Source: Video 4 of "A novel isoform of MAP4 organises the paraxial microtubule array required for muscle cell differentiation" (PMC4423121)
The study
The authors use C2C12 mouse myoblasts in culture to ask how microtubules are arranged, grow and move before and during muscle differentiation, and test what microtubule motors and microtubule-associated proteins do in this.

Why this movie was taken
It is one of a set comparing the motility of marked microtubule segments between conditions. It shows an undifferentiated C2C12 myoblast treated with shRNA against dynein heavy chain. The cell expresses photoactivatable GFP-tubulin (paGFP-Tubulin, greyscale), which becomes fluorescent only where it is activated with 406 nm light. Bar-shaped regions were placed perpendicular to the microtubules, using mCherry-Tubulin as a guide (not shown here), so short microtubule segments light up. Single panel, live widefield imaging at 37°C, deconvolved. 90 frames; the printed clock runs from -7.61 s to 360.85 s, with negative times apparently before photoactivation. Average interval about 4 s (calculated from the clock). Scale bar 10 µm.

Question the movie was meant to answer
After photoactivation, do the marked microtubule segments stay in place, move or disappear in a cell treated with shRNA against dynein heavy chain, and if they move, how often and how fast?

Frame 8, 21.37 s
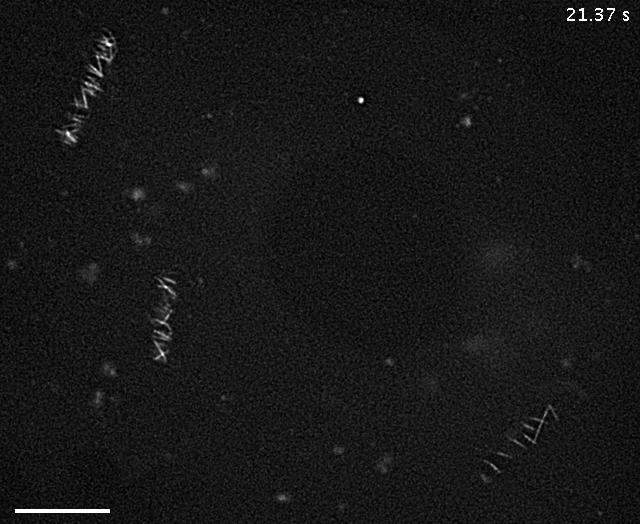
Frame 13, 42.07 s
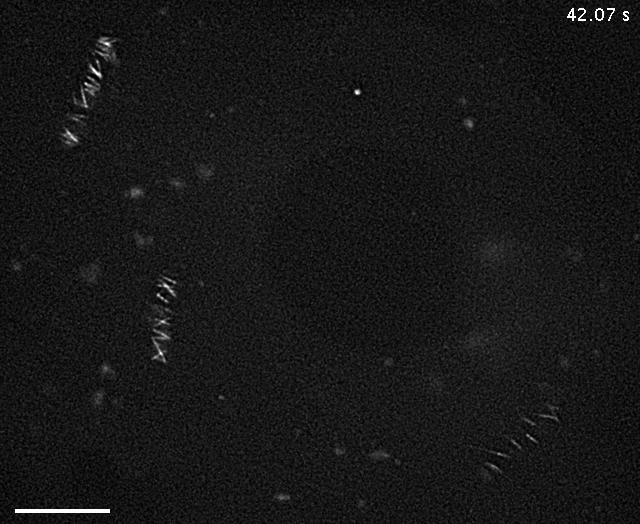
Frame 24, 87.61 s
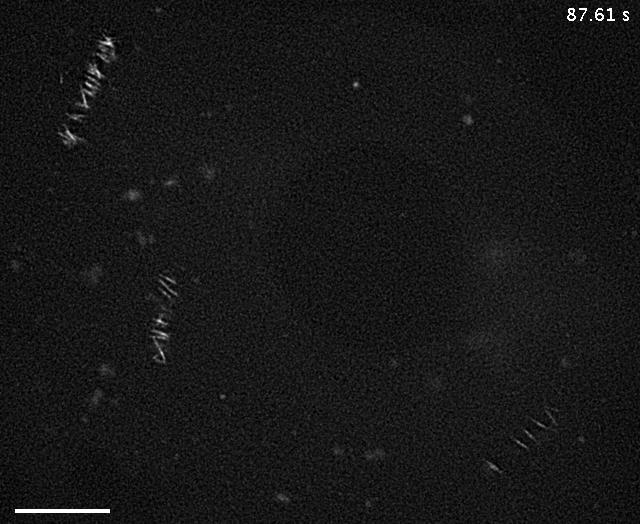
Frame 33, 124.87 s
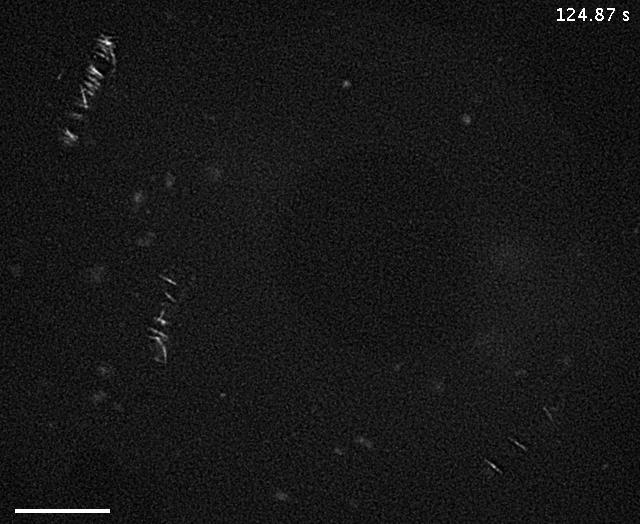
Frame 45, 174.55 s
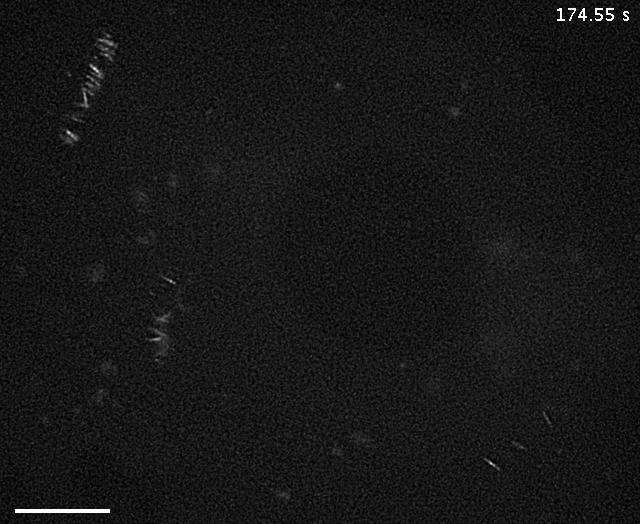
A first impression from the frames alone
One marked microtubule segment jumps about 3.7 µm, stalls and curls into a U, then jumps again. Seen: a segment's place in the bar empties between 92 and 96 s. A filament of similar length and brightness lies displaced toward the nucleus at 96 s and is strongly curved at about 104 s. It is displaced again by about 108 s, then lost to blur. Inference: motor force continues while the leading end is blocked or held, so the short polymer buckles and is then released. The rest of the array stays put, so transport here may be a rare release event (severing or detachment from a crosslink) followed by fast sliding, not slow continuous sliding. That would make anchoring, and not motor force alone, the limiting step after dynein knockdown. Identity across the 4 s gaps is inferred.

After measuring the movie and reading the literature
A microtubule piece hops, bends, then probably hops again
In one muscle precursor cell treated to reduce the motor dynein, one short marked microtubule piece left its row in a fast hop, bent, and probably hopped again, while similar bending occurs in the untreated cell and the kinesin-depleted cell of the same study.

What cannot be tested comes first. The movie has no second dynein-shRNA cell, no whole-microtubule channel and one frame every 4 s, so the motor, the existence of an anchor or cut, and any difference from control stay open. The claim rests on one event in one of three bars of one cell.

The first hop and the bend are real. In the lower-right bar a marked segment rotates at frame 25 and its place is empty at frame 26, when a thin filament lies 3.76 µm away toward the nucleus. It then slips back about 0.9 µm and stays almost still while bent by about 60 degrees. The signal is well above anything earlier in that area, and drift is far too small to explain it.

The second hop, 2.56 µm between frames 28 and 29, is only probable. The object has become compact, and roundish spots, probably vesicles, visit the same area later. The starting segment is also uncertain, because a neighbour of similar brightness vanishes one interval earlier. The claim that the rest stays put fails in this bar: detected objects fall from seven at frame 8 to two at frame 26, although the upper-left bar is steadier.

Bending is not special to the knockdown. A control segment leaves its bar, bends by 96 degrees and partly straightens, and the Kif5b-shRNA cell keeps a strongly bent segment. In the differentiated cell, viewed in 12 of 20 frames, only small displacements were seen. An automatic jump search missed the control event in its crowded bar, so it gives no comparison between conditions.

The source paper already plots rarer but faster sliding after dynein knockdown (Fig 1G,H) and marks looping segments in its control row (Fig 1E). Its shDHC row shows a nearly static bar with a small displaced segment, probably from this cell, but not this event. The blot shows reduced dynein with a band remaining, so residual dynein is possible. In differentiated cells the paper finds few fast or looping events after dynein knockdown. Kent et al. describe transport against transient pinning points, bending and release in another cell type, with dynein as the proposed motor.

The plain reading is active transport with bending where part of the filament is held. That detachment limits transport is a possibility raised by a swing that returned without escape, not a result. The same averages would follow if slower dynein-driven movements were simply lost. A test needs sub-second imaging with the mCherry channel and waiting times, pauses and run speeds scored in many cells per condition.

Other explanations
1. Release from an anchor or crosslink, or severing, is the limiting step (first reader). Needs waiting times, severing seen in the mCherry channel, and many cells; none can be run here. For: sudden onset; a swing at frames 11-14 that returns without escape. Against: no anchor or cut seen; 1 event. About 15-20%; compatible with the main reading.
2. The displaced filament is the vanished neighbour or came from elsewhere. For: two segments lost within two intervals, overlapping brightness. Against: the frame 25 rotation continues from the frame 24 position. About 20%; a marked segment would still have moved.
3. Vesicle. Frames 26-28: under 3%, since the object is thin and curved. Frames 29-30: about 30%, since the spot is compact and roundish spots visit the same area later. For the same object: the bent filament vanishes in the frame in which the spot appears, and the spot is the brightest hit of the search (z 19.3).
4. Passive diffusion of a free fragment. Against: steps of 3.76, 0.18 and 0.09 µm in equal intervals. About 7%.
5. Drift, splice or focus. Several spots brighten together in frames 54 and 89, not in 25-30; frame means are steady. About 1%.

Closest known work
Nearest: PMC4790857 (opened at passages; LLC-PK1 cells): segments transported toward transient pinning points bend, then unpinning lets them relax. Same: transport, holding, bending, release. Differs: bends within long microtubules, dynein proposed as the motor, fewer bends when dynein is inhibited. Left as new: only one instance in a dynein-shRNA myoblast of a piece relocating by micrometres with a bend after the hop.
PMC4423121 (source, opened): rare and fast sliding after dynein knockdown, and looping in control; averages rather than pauses within an event.
PMC4739764 (opened at passages; Drosophila): kinesin-driven sliding inferred to stay intact after dynein depletion; no hop-and-bend event.
PMC3762337 (abstract only): dynein crosslinks and slides microtubules in vitro; background only.

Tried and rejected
The jump search cannot compare conditions: it finds 11 hits here, 4 in Video 5 (all in frame 71) and 1 in Video 2, but it misses the visible control event at Video 2 frames 13-15, because crowded bars hide jumps. Its low counts in Videos 2 and 5 are therefore not evidence of absence.
The in-bar versus out-of-bar signal counts debris and was not used. Box-integrated brightness could not settle identity: emptied positions still read 3300-3500. Curvature at frames 29-30 is unreliable. An earlier statement that later frames in the landing area reach at most z 10.8 applied to sampled frames only; a check, with another filter, finds 13.0 at frame 68. Event rates were not recounted.

